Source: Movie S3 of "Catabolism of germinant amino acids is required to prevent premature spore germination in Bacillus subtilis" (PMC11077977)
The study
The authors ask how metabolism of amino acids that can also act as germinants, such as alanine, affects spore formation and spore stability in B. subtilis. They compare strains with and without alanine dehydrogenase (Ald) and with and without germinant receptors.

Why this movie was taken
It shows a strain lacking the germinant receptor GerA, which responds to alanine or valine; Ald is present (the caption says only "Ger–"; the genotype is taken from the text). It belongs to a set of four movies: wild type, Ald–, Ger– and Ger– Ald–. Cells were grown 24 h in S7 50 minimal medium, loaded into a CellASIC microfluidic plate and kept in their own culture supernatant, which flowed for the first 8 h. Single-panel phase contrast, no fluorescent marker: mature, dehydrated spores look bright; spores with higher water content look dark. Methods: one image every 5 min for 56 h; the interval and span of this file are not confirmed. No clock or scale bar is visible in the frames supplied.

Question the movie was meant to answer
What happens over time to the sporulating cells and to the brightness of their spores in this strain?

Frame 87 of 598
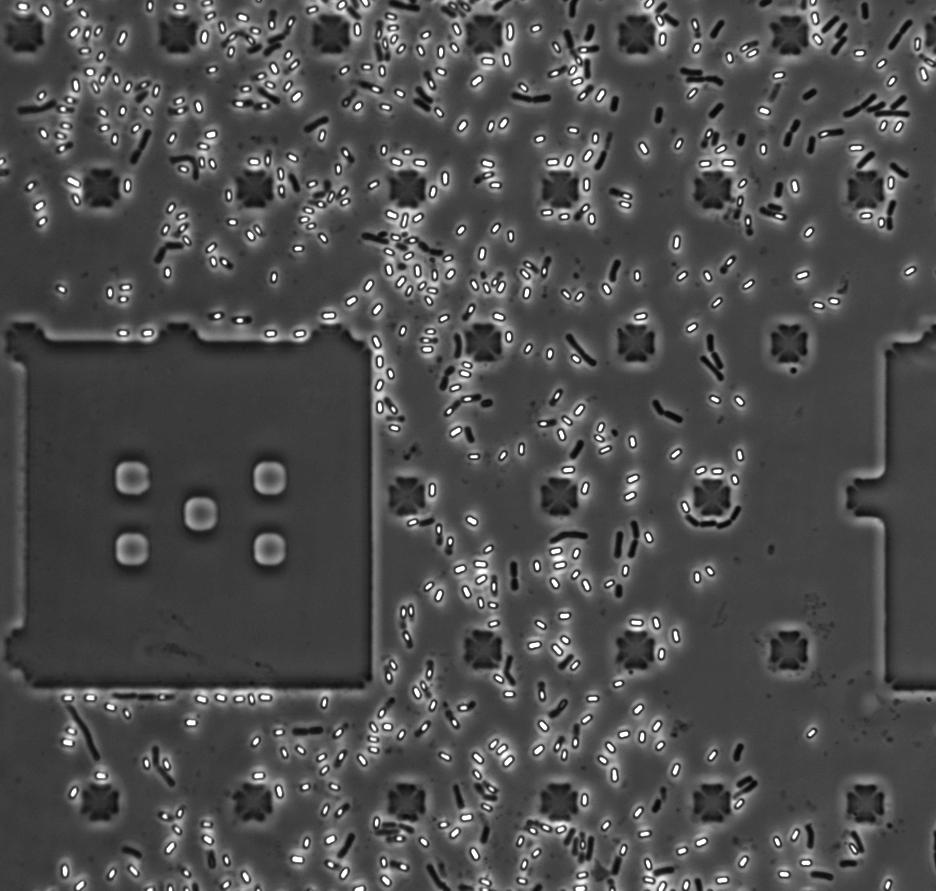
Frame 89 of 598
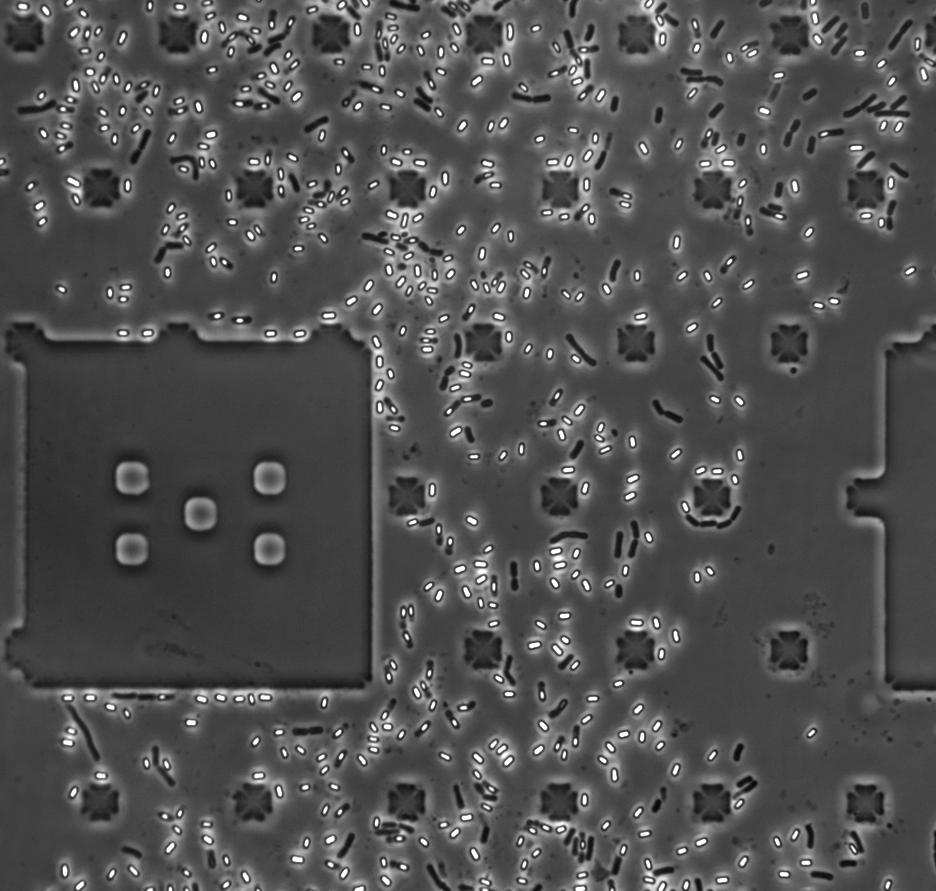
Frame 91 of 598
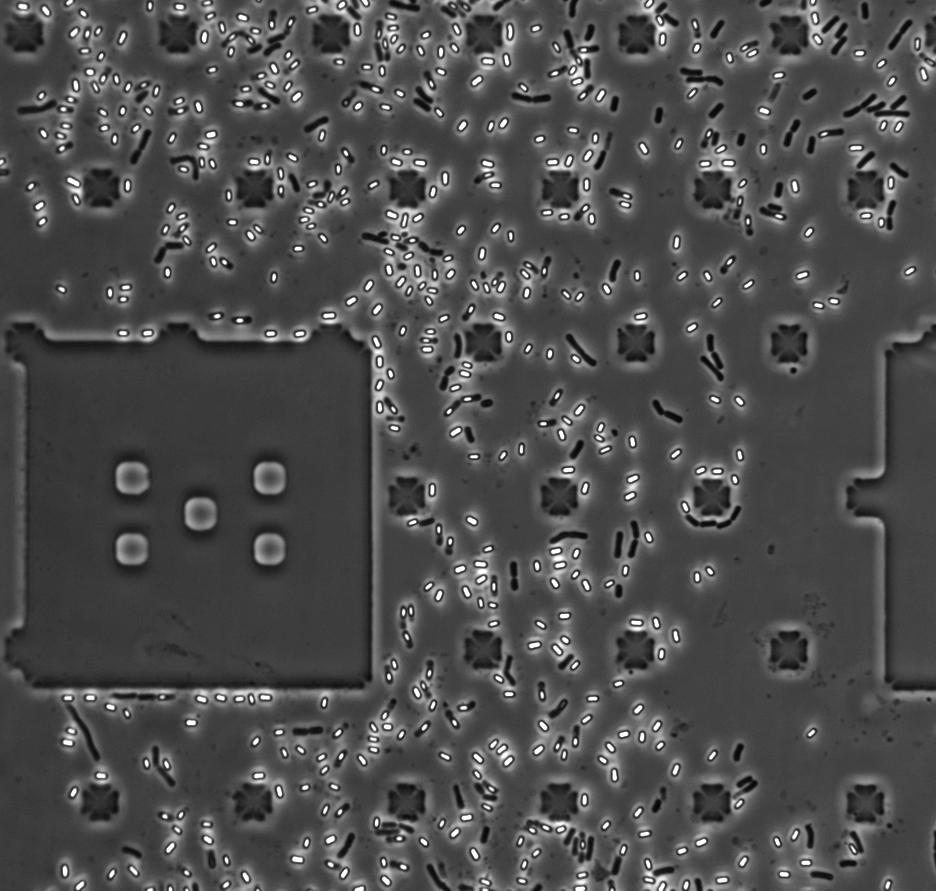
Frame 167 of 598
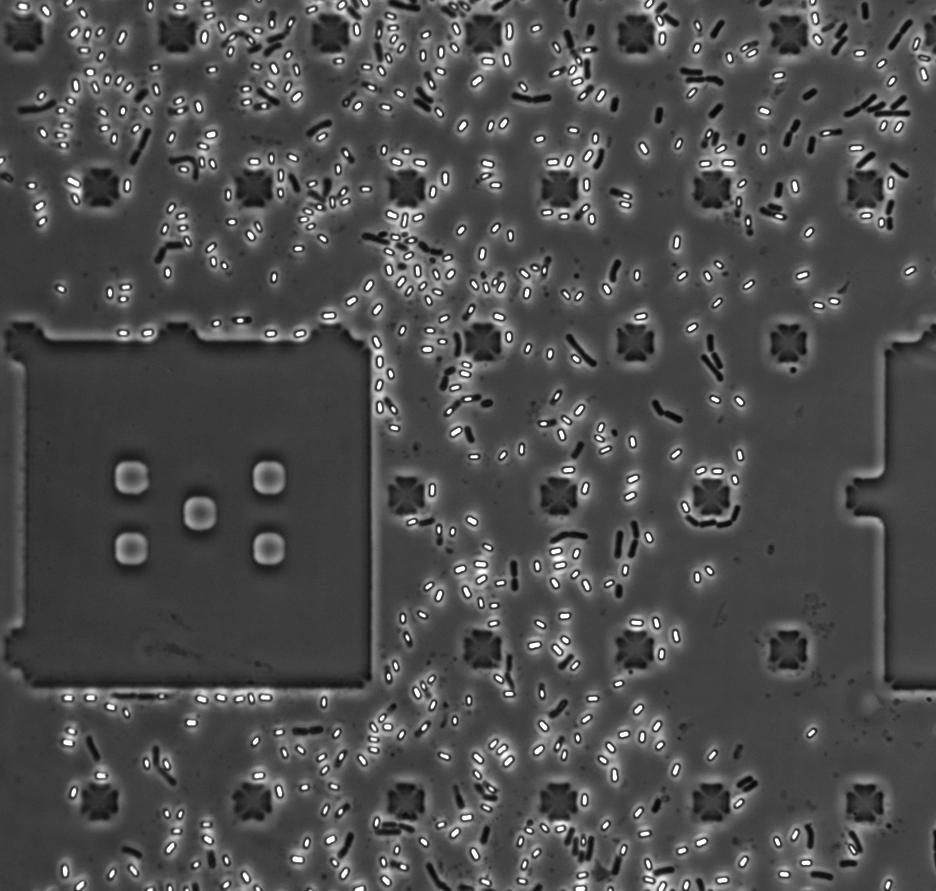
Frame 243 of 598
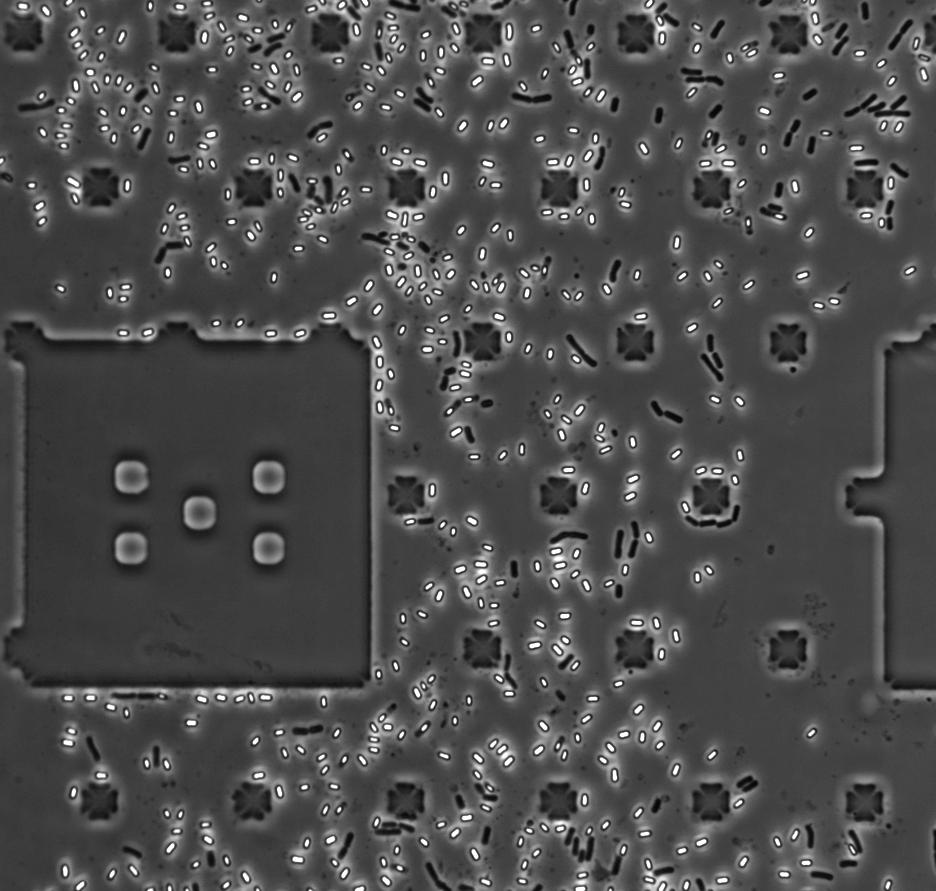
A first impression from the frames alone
The growing clone makes no visible spore, although its generations slow to many hours. Seen: through frame 597 none of the clone's cells shows a phase-bright forespore, while generation times lengthen from under 5 h to more than 11-15 h (assuming 5 min frames). Established: slow nutrient limitation normally favours Spo0A activation, and forespores become bright within several hours of asymmetric division. Inference: the clone may be locked out of sporulation (low Spo0A phosphorelay activity, a mutation, or a growth state that avoids sporulation), or a trickle of nutrients may hold it above the sporulation threshold. This contrasts sharply with the neighbours, most of which sporulated in the same medium.

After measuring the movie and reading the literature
Slowly growing bacteria leave no bright spores
In a starving Bacillus culture full of finished spores, one small family of cells kept growing and dividing slowly for two days without a bright spore, but the roughly seventy other cells that had not visibly started sporulating when filming began made none either.

What cannot be decided comes first. There is no membrane stain, Spo0A reporter or recovery of cells, so neither a lockout from sporulation nor the absence of a dark forespore can be tested. My detector for polar dots failed on known forespores.

By loading, 24 h into minimal medium, most cells had already chosen. The field is full of bright spores at frame 1, and the six brightening sites I viewed were forespores already visible then or bright spores that shifted.

The family beside the upper pillar is real. A short dark rod divides near frame 82 and yields 13 cells over three rounds of division; 0 of 13 shows a bright spore. Six divided, one lysed and six were unfinished when the film ended. The timing in the claim needs correction: the first cycle lasted at least 6.8 h, later ones about 10-11, 14.5, 16-20 and 22 h. Growth does not slow steadily. Area doubles in 7-15 h until about frame 440, fastest at frames 170-252, then in 14-15 h and finally 21-23 h.

The claim compares the clone with neighbours that sporulated, but those had committed before filming. Of 69-74 rods still plainly dark at frame 1, none gained a new bright forespore at four later frames, judged by eye. No spore after loading is thus the rule in this movie. These rods mostly did not grow, so they are an imperfect match for the clone; growth is what sets it apart. In Movie S4, two dark clusters followed from frame 1 also grow and show no bright spore, as do two clusters that drifted in. That makes a private mutation unnecessary, not excluded. Lysing cells are seen; that they feed the clone is inferred. Flow ended at 8 h and growth continued.

Evidence against this ordinary reading: published work links slow growth to high Spo0A activity, with about 65% of fourth-generation cells sporulating. The clone's seven completed fates belong to its first three generations, and its six fourth-generation cells were unfinished, so the conflict is weak. Also, two of the six last cells carry a dark-ringed polar dot for 5-6 h, which may be an early or stalled forespore or a tilted pole. 'No bright spore' is supported; 'no forespore' is not.

In the passages and the two figures showing this movie, Fig. 3C and Fig. S3, the paper does not mention or display the clone. Slow growth without sporulation is known (in a mutant), as is sporulation after several divisions. What is left is one further example, of modest interest.

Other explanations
1) Heritable block (mutation in the founder): about 8%. For: 0 of 13 cells. Against: 0 of about 70 unrelated rods also sporulate, and two S4 clusters behave alike. Untested: needs recovery of cells.
2) A distinct low-Spo0A lockout in this clone: about 10%. Untested: no reporter.
3) Sporulation begun but slow or aborted (polar dots): about 7%. For: 2 of 6 last cells, dots persist 5-6 h. Against: centres never brighten, cells still elongate, pole tilt or focus gives similar rings. The detector failed on known forespores, so this is neither shown nor excluded.
4) Founder arose from an earlier germinated spore: cannot be tested, it precedes frame 1; would not explain absence of spores.
5) Display or focus artefact: rejected for growth and division, since neighbouring spores stay bright in the same plane.

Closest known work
Nearest opened: PMC5289222 (passages). Same: starving lineages grow and divide several times before deciding; slow growth raises Spo0A activity. Reported: growth-rate threshold predicts fate with 81% accuracy; sporulating fraction about 10% in the first generation, about 65% in the fourth. Differs: reporter strains on resuspension medium, many sporulate, and division length falls with slowing, whereas A2 became long.
PMC6385201 (passages). Same: non-sporulating B. subtilis grow slowly on traces, probably from lysed cells. Differs: delta-spoIIE mutant, near-coccoid, doubling about 4 days.
Not opened, abstract only: PMC3269414 (deferral over divisions), PMC5754360. A bet-hedging time-lapse study recalled from memory was not found; a lead only.
Left as new: one unlabelled clone in a delta-gerAB strain in spent S7-50 that divides three times over about 50 h with no bright spore.

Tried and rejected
Field-wide dark-area scan: the clone was the top hit in the main movie, but other hits and a second scan were largely walls and pads, so clones in other movies could not be counted automatically. Rod-by-rod growth gave three candidates, small or affected by merging, inspected no further; so 'the only growing clone' is not claimed. Bright-forespore search found seven main-movie sites; of six viewed, all were forespores already visible at frame 1 or bright spores shifting position; the seventh was not viewed closely in that sheet. First polar-ring detector was swamped by halos; its replacement failed its controls. First area total included static objects and was replaced. Comparing the clone with neighbours that sporulated was rejected: they had committed before filming.

